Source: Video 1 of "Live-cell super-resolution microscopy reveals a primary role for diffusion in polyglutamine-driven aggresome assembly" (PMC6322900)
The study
The authors use cultured human HEK293-derived cells with inducible expression of part of huntingtin exon 1 carrying 72 glutamines (HDQ72), fused to EGFP or to a SNAP tag. They combine live super-resolution imaging, particle tracking and modelling to study how the protein assembles in cells. The paper calls the small bodies in the cytosol aggregates or clusters, and a large body near the nucleus an aggresome.

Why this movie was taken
It is a high-speed structured illumination (SIM) recording of cytosolic polyglutamine aggregates. Single panel; green shows the HDQ72 protein (which of the two tags is not stated for this movie). No drug treatment is mentioned. There are 120 frames; the legend gives 2 Hz, but the related figure text gives 5 Hz over 24 s, so the timing is uncertain. No clock is printed, and the white scale bar has no value.

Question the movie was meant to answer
What do the polyglutamine aggregates in the cytosol look like, and how, if at all, do they behave over time?

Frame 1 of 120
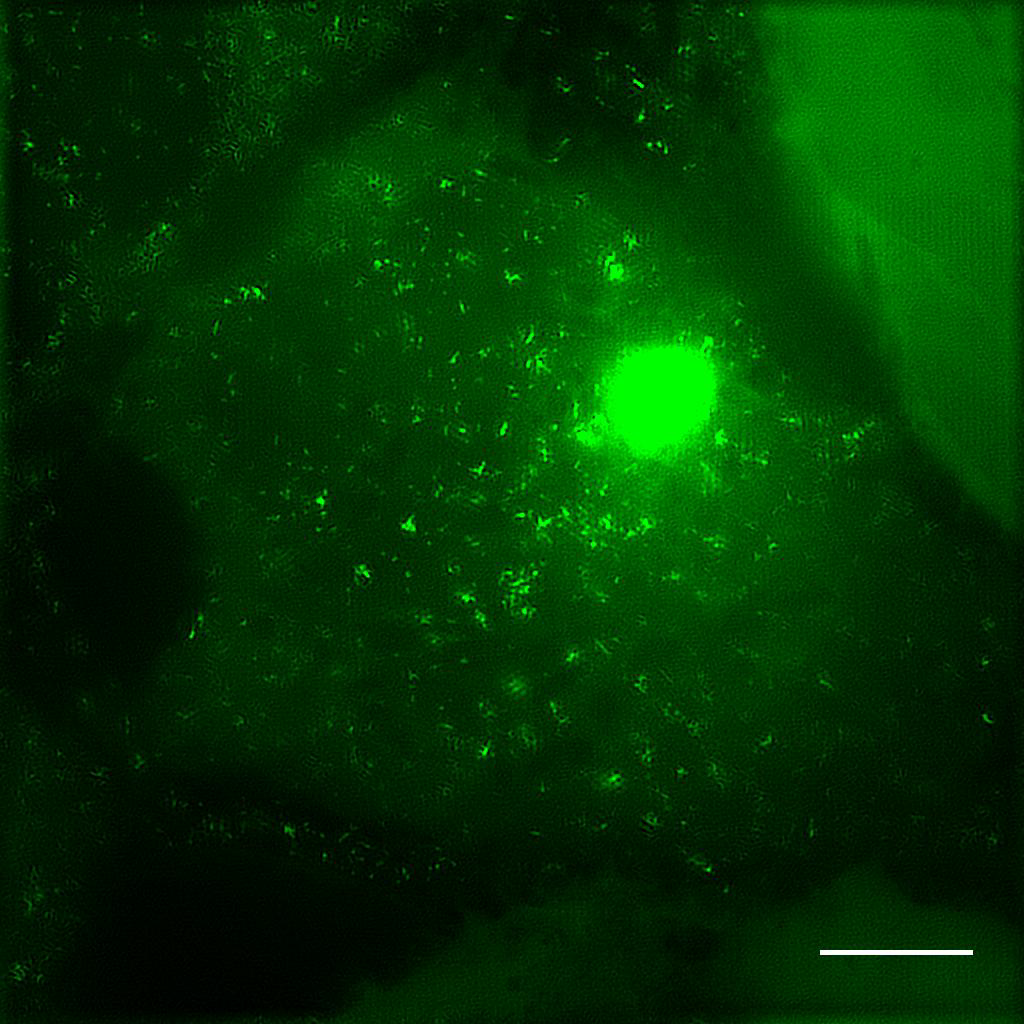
The central cell has already converted much of its mutant huntingtin fragment into assemblies: one very large, rounded body, probably the aggresome, and scores of small clusters scattered through the cytoplasm, over a faint pool of dispersed HDQ72. Expanded polyglutamine tracts stick to one another, so once assemblies nucleate they can draw in soluble protein. The adjacent cell past the aggresome fits this, because its HDQ72 is bright, nearly even and free of obvious clusters, as expected before nucleation, although expression level may also differ. Other neighbours carry small clusters too.

In other work, dynein carries aggregates along microtubules toward the centrosome, where they build an aggresome; clusters could also arrive by diffusion and stick on contact. Here, several clusters lie against or close to the aggresome, which would suit either route, but one frame cannot show arrival. The nucleus is not clearly outlined, so a juxtanuclear position is assumed.

The recording asks whether the clusters jiggle, travel directionally, fuse or stay anchored within seconds. Many look like ragged specks or short streaks; since SIM combines several exposures, motion or reconstruction noise could cause this, so I would not read them as fibrils. The aggresome is saturated, hiding its interior.

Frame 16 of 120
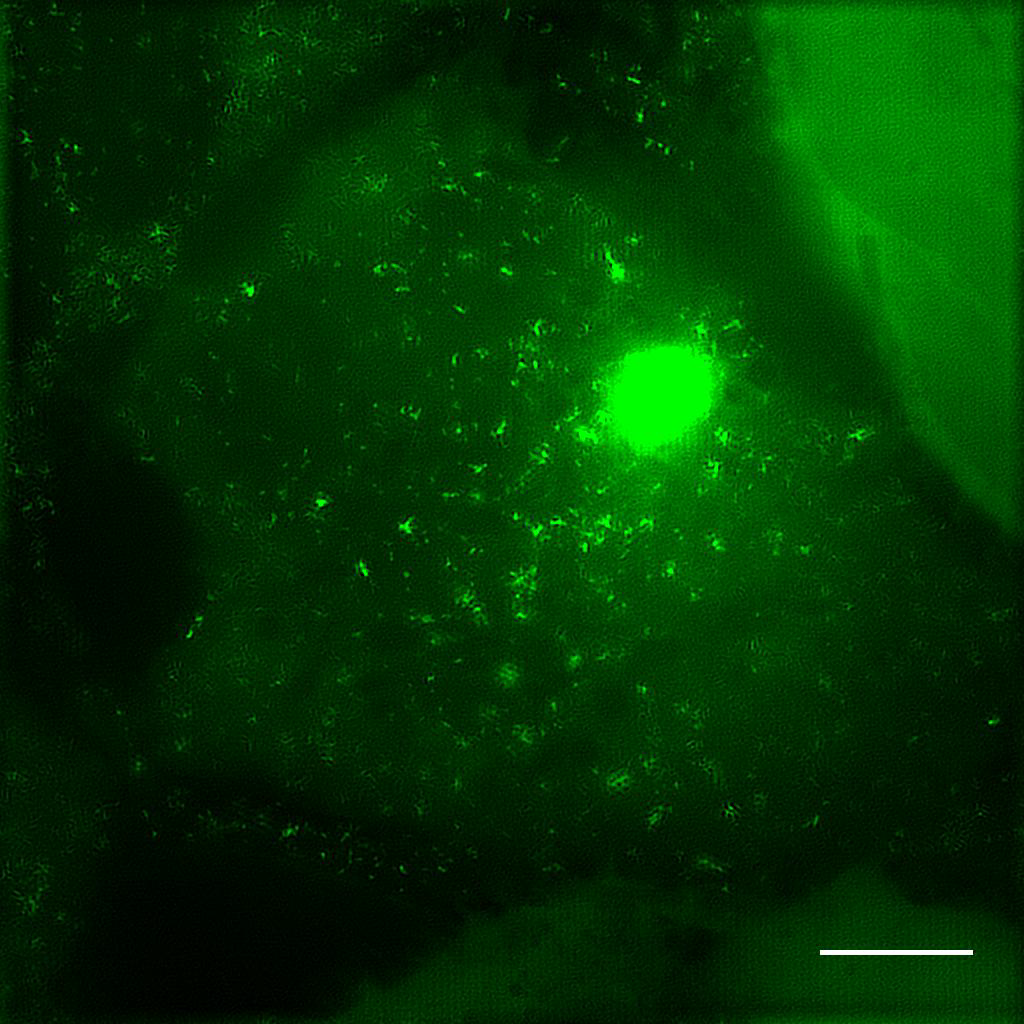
The larger HDQ72 clusters jiggle in place rather than travel. Over this interval, about 3 s at 5 Hz or 7.5 s at 2 Hz, the bright cluster beyond the aggresome, the one touching its edge and several isolated ones deeper in the cytoplasm keep their positions to within about their own width. A blurrier cluster farther from the aggresome shifts slightly more. Dynein typically runs at around a micrometre per second, so sustained transport should have carried a cluster well past its own width. I see no such run and no convergence on the aggresome, though brief or rare runs could be missed.

Probably thermal and motor-driven stirring of the cytoplasm moves the clusters, while crowding, cytoskeleton and organelles hinder them; tethering is also possible. Many smaller clusters change outline or cannot be matched between frames, which fits faster motion or drifting out of focus, so their disappearance is not evidence of dissolving or fusing. The aggresome holds its place and outline, and the diffuse neighbour still has no clear clusters.

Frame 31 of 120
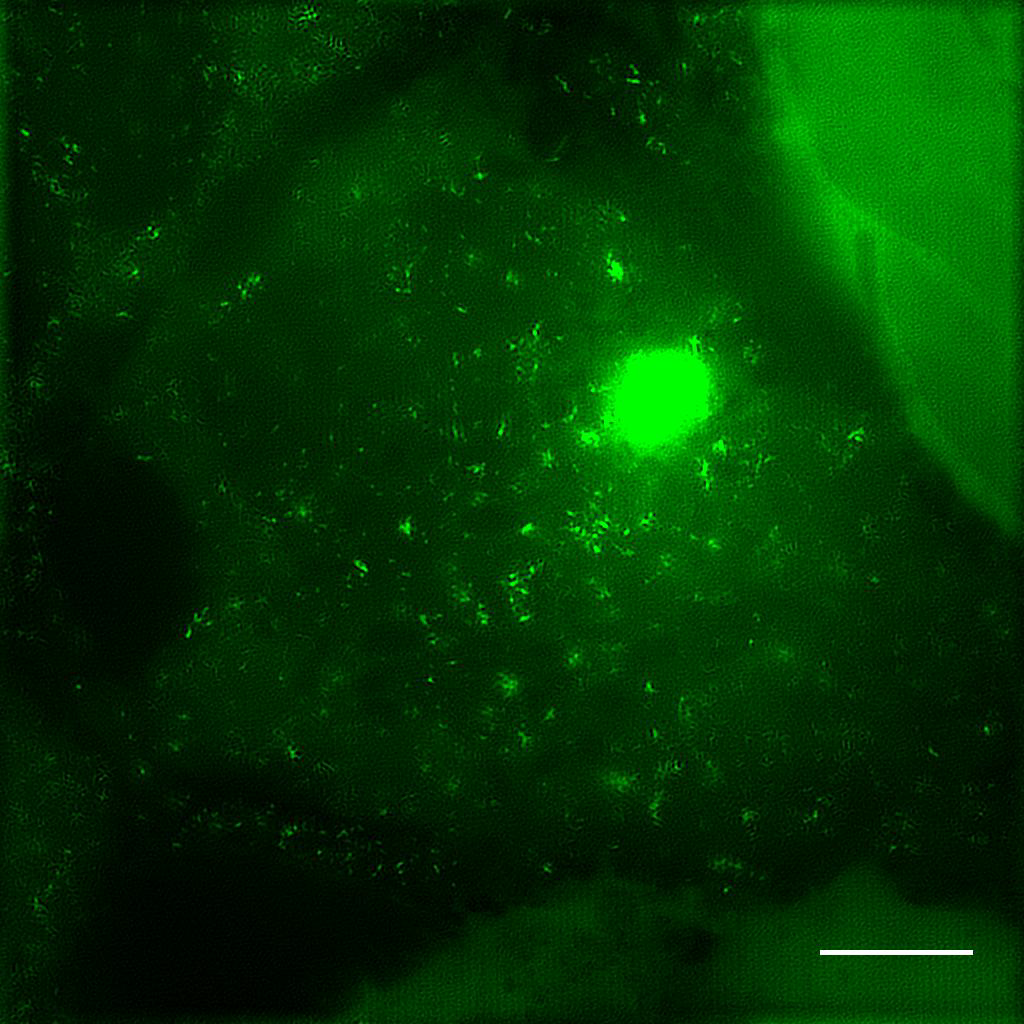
The larger HDQ72 clusters mostly stay caged in the cytoplasm, and the longer wait now supports confinement over slow wandering. A freely diffusing particle would spread farther as time passes. Yet the bright cluster beyond the aggresome, the one at its edge, the one toward the diffuse neighbour and two deeper in the cytoplasm again shift by no more than about their own width, while wobbling and changing outline. A local mesh of cytoskeleton and organelles, or tethering, probably holds them.

Two exceptions appear. A bright, isolated cluster deeper in the cytoplasm shifts away from the aggresome by about its own width late in the interval and blurs, probably by drifting out of focus. Over the last five or six frames, a compact speck below the aggresome, on the side facing the diffuse neighbour, moves toward the aggresome by more than its own width. This is too short to tell a motor pull from chance steps.

The clusters just below the aggresome rearrange slightly and stay separate, and I see none merging with it. Fewer small clusters stand out across the cell and neighbours. Bleaching or poorer reconstruction could cause that, so I would not infer a loss of aggregates. The aggresome keeps its place, and nucleation is still not evident in the diffuse neighbour.

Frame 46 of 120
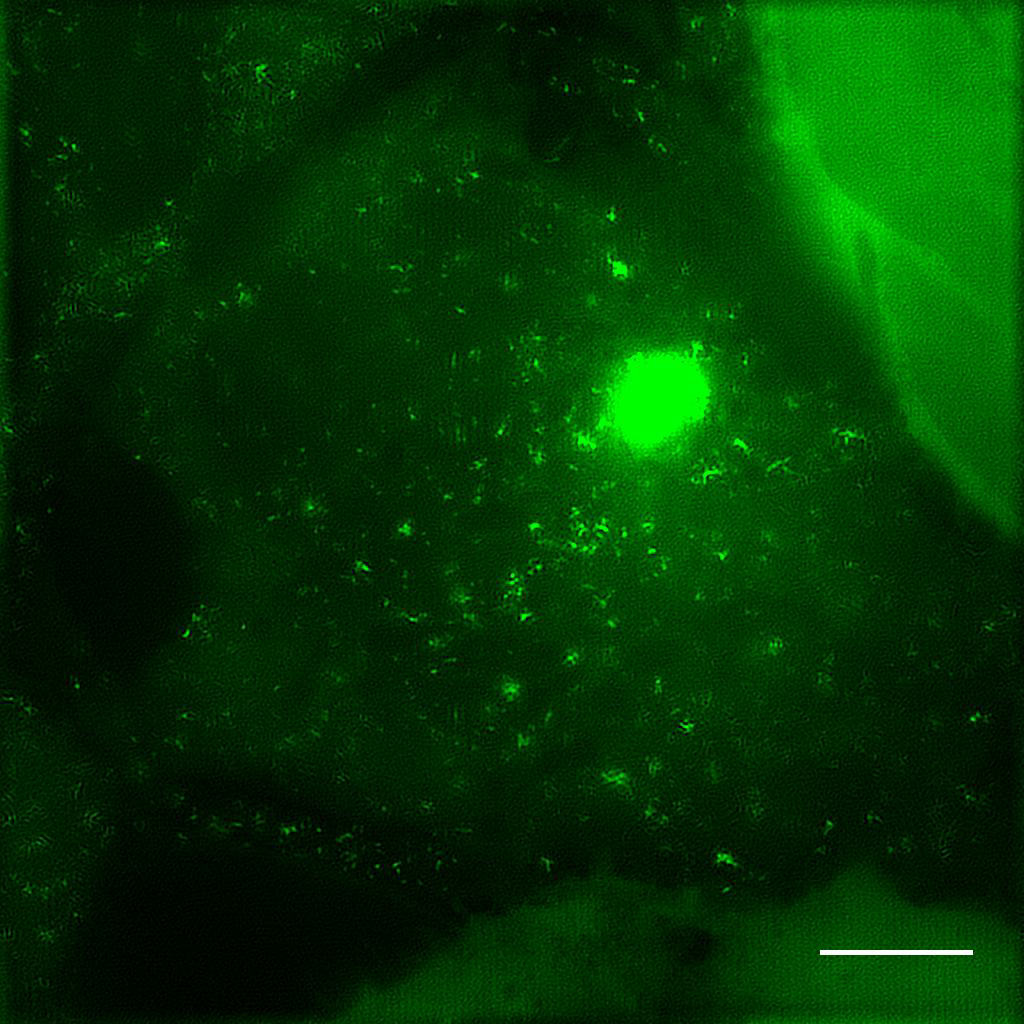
The cytoplasm now carries two compact HDQ72 specks along nearly straight paths while most larger clusters stay caged. The speck below the aggresome keeps moving toward it for most of the interval, over several of its own widths, then dims well short of it. Another speck, on the side of the cell away from the diffuse neighbour, runs outward for about ten frames, covering about a quarter of the scale bar or slightly more. Such persistent headings suit brief motor-driven transport or flow of cytoplasm around an organelle, although a few straight paths can arise by chance. Because one heads in and the other out, they show no common delivery to the aggresome.

One cluster beside the aggresome, facing the diffuse neighbour, also escapes tight confinement. It shifts outward by slightly more than its own width, mostly in the first half of the interval, then slows. The cluster next to it stays put and only changes outline, which argues against whole-cell drift. A hop between pockets of the mesh, or a short push, would fit. It also shows that proximity to the aggresome need not mean capture.

The larger clusters beyond the aggresome and at its edge remain confined. I see no fusion with the aggresome, and the diffuse neighbour still lacks clear clusters.

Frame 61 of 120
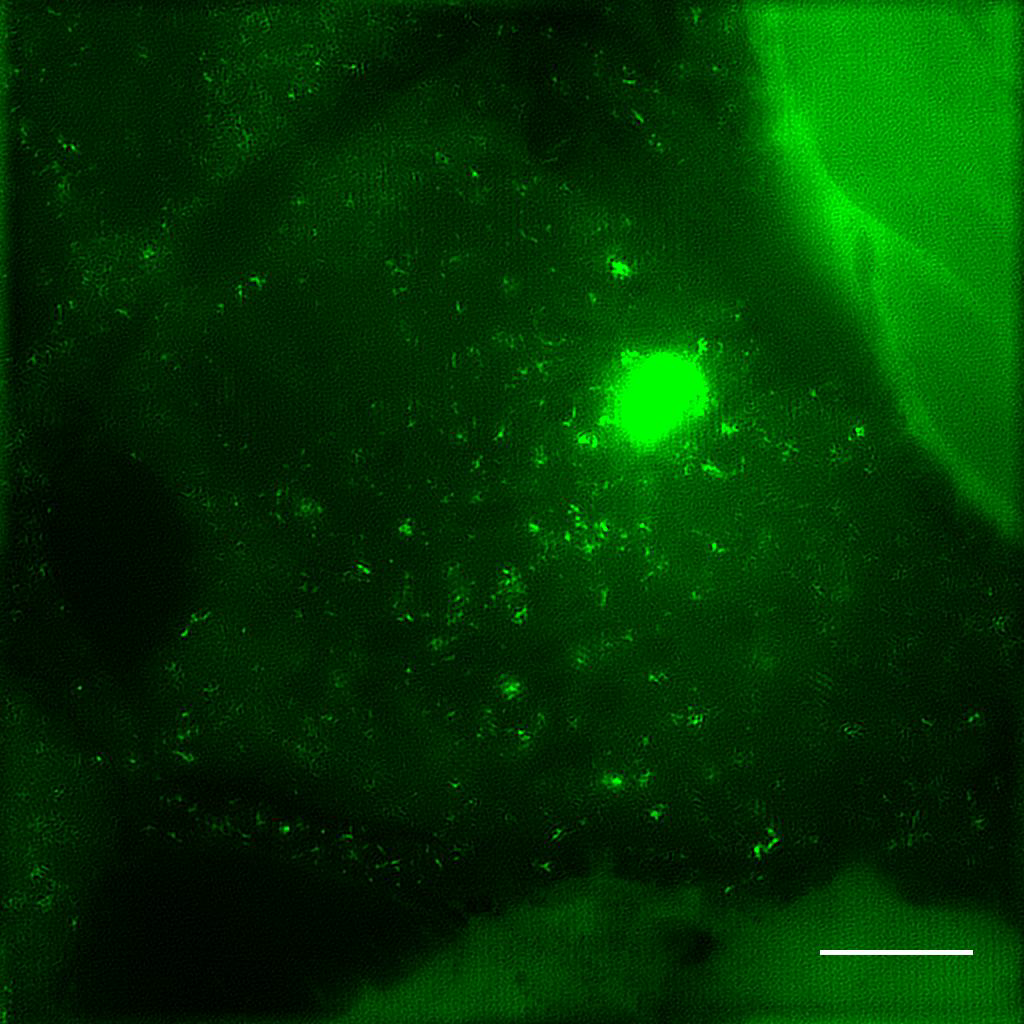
A cluster near the cell's lower margin, away from the aggresome, makes the clearest jump so far and then meets another aggregate. It stays put early in the interval, shifts by roughly its own width or more within about two frames, springs partly back, and moves out again. Meanwhile a smaller aggregate approaches over about six frames from the inner side, and the two touch by about frame 59, ending as one extended, bent outline. An immobile speck close by moves with neither, so the cell has not drifted. Abrupt displacement suits a brief motor pull, a push from an organelle, or release from a local cage. The contact shows how stirring can bring sticky polyglutamine assemblies together, but a shared outline is not yet fusion, and overlap in depth is possible.

The cluster that earlier stepped outward beside the aggresome now moves along and slightly back toward it, with no merging visible. That reversal weakens directed export and suggests wandering within a larger pocket.

The bright cluster beyond the aggresome and several deeper ones remain confined, so mobility differs between places. A small companion of the former fades early, perhaps by leaving focus. The aggresome keeps its place, and the diffuse neighbour still has no clear clusters.

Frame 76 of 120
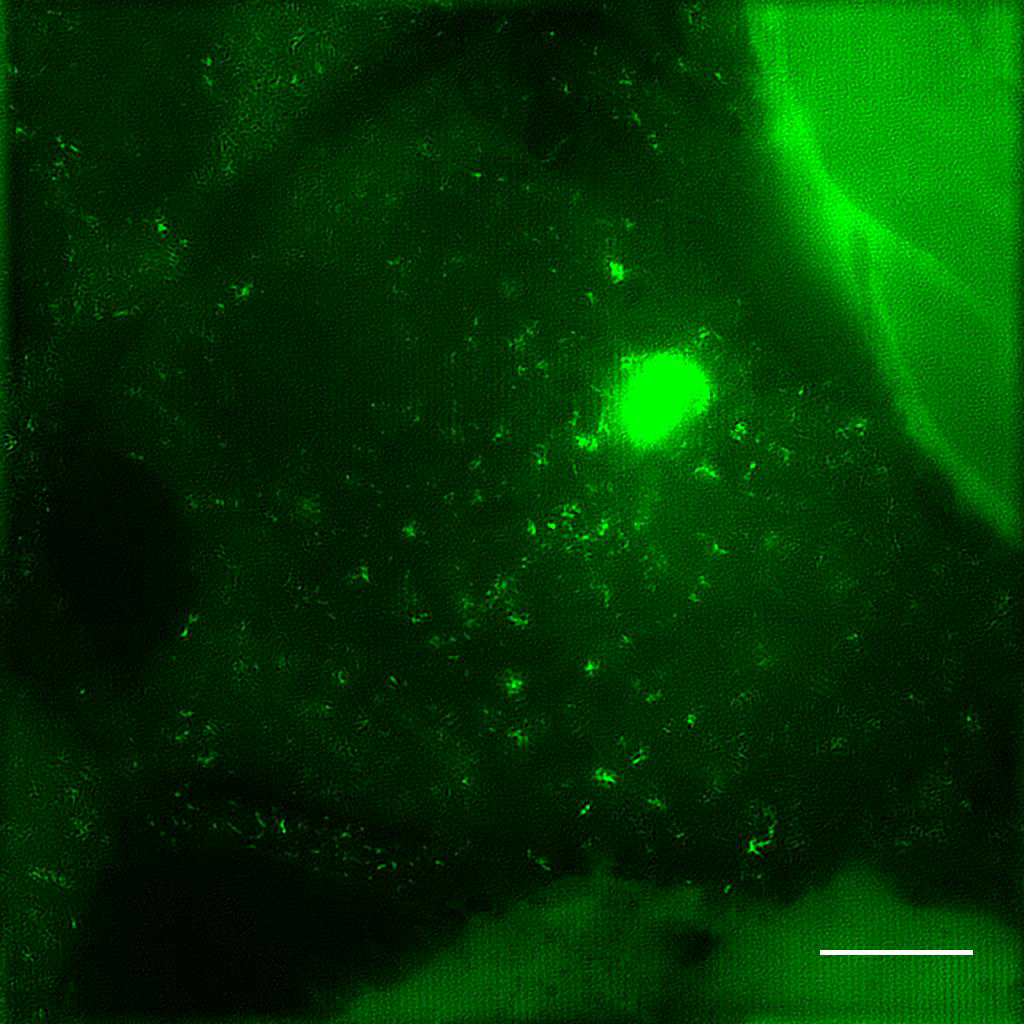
A cluster at the central cell's lower margin, at the end far from the aggresome, abruptly sets off along the margin. It rests beside other clusters until about frame 73, then moves by well over its own width in the last three frames, leaving those neighbours behind. Such a sudden start from rest suits a motor engaging, or release from a tether followed by a push; the stretch is still short.

The two aggregates that met farther along the lower margin stay in contact, or overlapping, throughout, as one bent outline that flexes and turns. That fits a loose pair more than a compact fused body. Another compact cluster inward of the same margin moves toward the aggresome by more than its own width.

The cluster beside the aggresome on the diffuse neighbour's side, which had stepped back, drifts outward again by about its own width, mostly midway through the interval. This reversal supports wandering within a larger pocket over steady transport, although brief pulls by opposing motors would also fit. Its final ring-like outline is probably from defocus, not a hollow core.

The bright cluster beyond the aggresome and several deeper ones barely shift, and I see no fusion with the aggresome. The diffuse neighbour still lacks clear clusters.

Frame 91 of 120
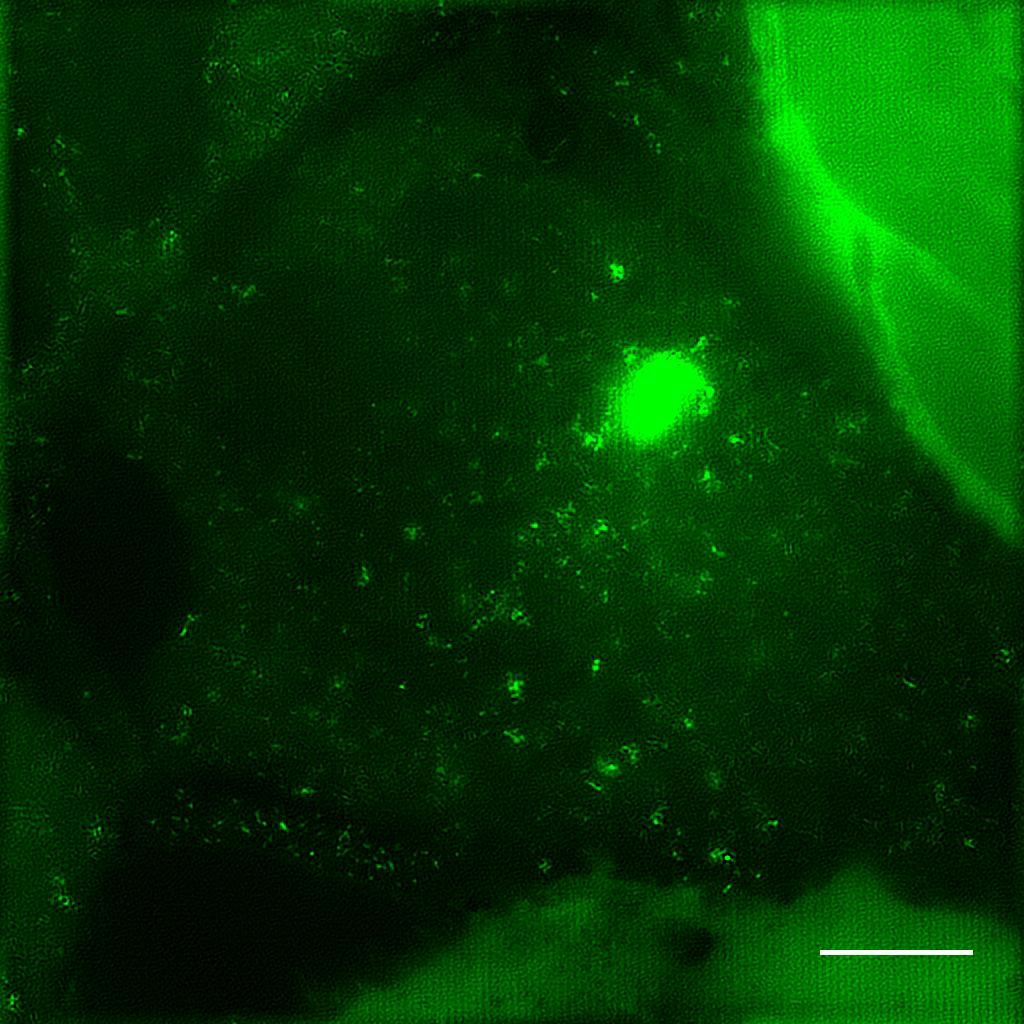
The cytoplasm moves one HDQ72 cluster in a sustained, nearly straight run. The cluster that set off along the lower margin keeps its heading through this interval, covering about 60% of the scale bar's length, with a short pause midway. Specks along the same margin stay put, so the cell is not sliding. Directed travel with a pause strongly suggests a motor on a cytoskeletal track, though no motor or track is labelled and organelle towing is possible. It travels along the margin rather than straight toward the aggresome, so this is not clear aggresome delivery.

The pair farther along the margin separates near frame 78. The larger cluster goes back along the margin to about where it sat before its jump, while the smaller partner remains near the outer site. Their contact was therefore reversible or only an overlap in depth, not fusion.

The wandering cluster beside the aggresome stays near its outer position, then steps back by about its own width in the last few frames. Its nearest neighbour toward the lower margin reorients almost in place, as do several deeper clusters. The aggresome's edge looks lumpier, which could reflect attached clusters or reduced glare. I see no cluster arrive and fuse, and the diffuse neighbour still lacks clear clusters.

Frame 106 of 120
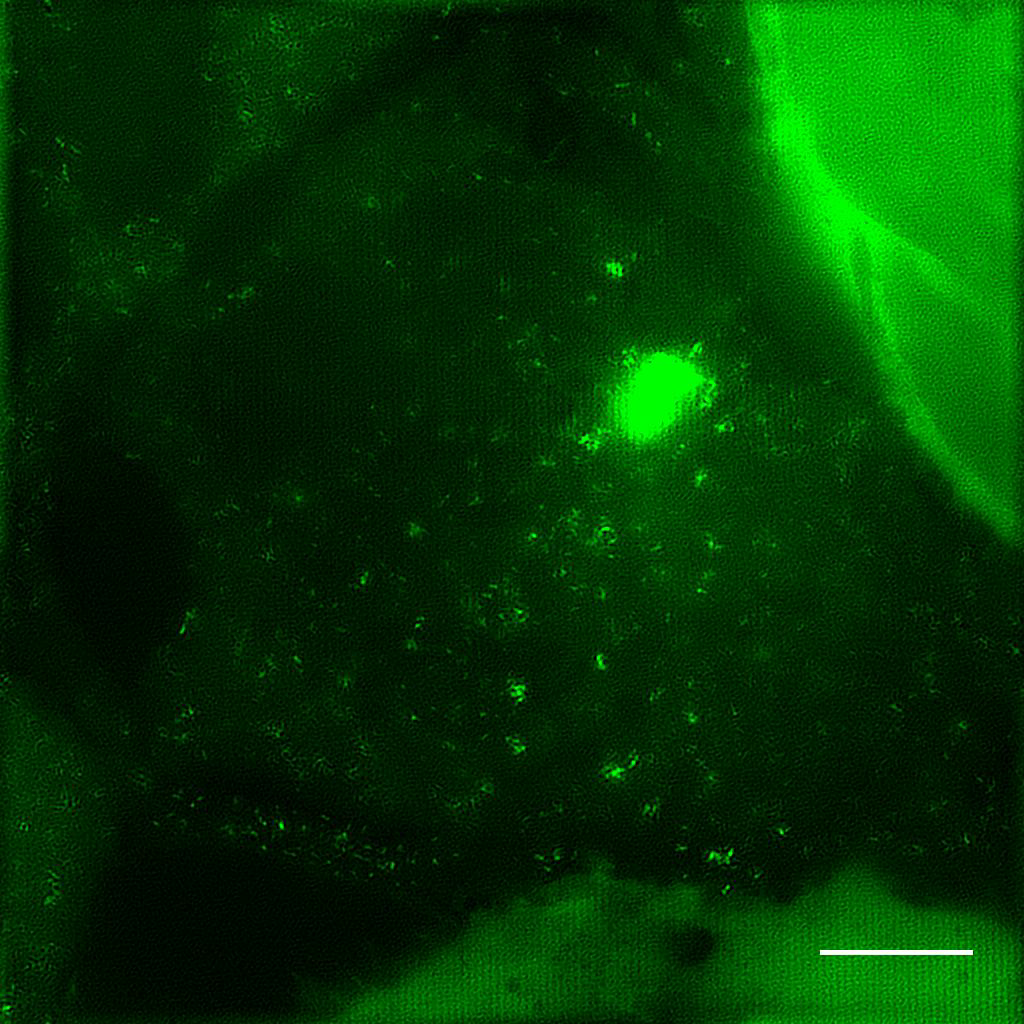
The wandering HDQ72 cluster beside the aggresome reverses again and moves inward. It shifts by about its own width or more from its place at the start of the interval, mostly in the first two-thirds, then nearly stalls with a gap still visible. Its nearest neighbour toward the lower margin barely shifts, so the cell has not drifted. Dynein could pull it this way, but this same cluster has already gone outward and back, so hops within a larger pocket fit better. It is not capture.

The cluster that ran along the lower margin advances a little farther in the first three or four frames, then fades, probably by leaving focus. Its destination is therefore unknown.

The cluster that jumped and returned near the lower margin now rests, as do the one beyond the aggresome and several deeper ones. Two adjacent deep clusters come closer until their outlines nearly touch; contact or overlap in depth could explain this, and fusion is not shown.

The lumps around the aggresome's edge keep their places throughout, which favours attached or closely held clusters over glare alone. The diffuse neighbour remains without clear clusters.

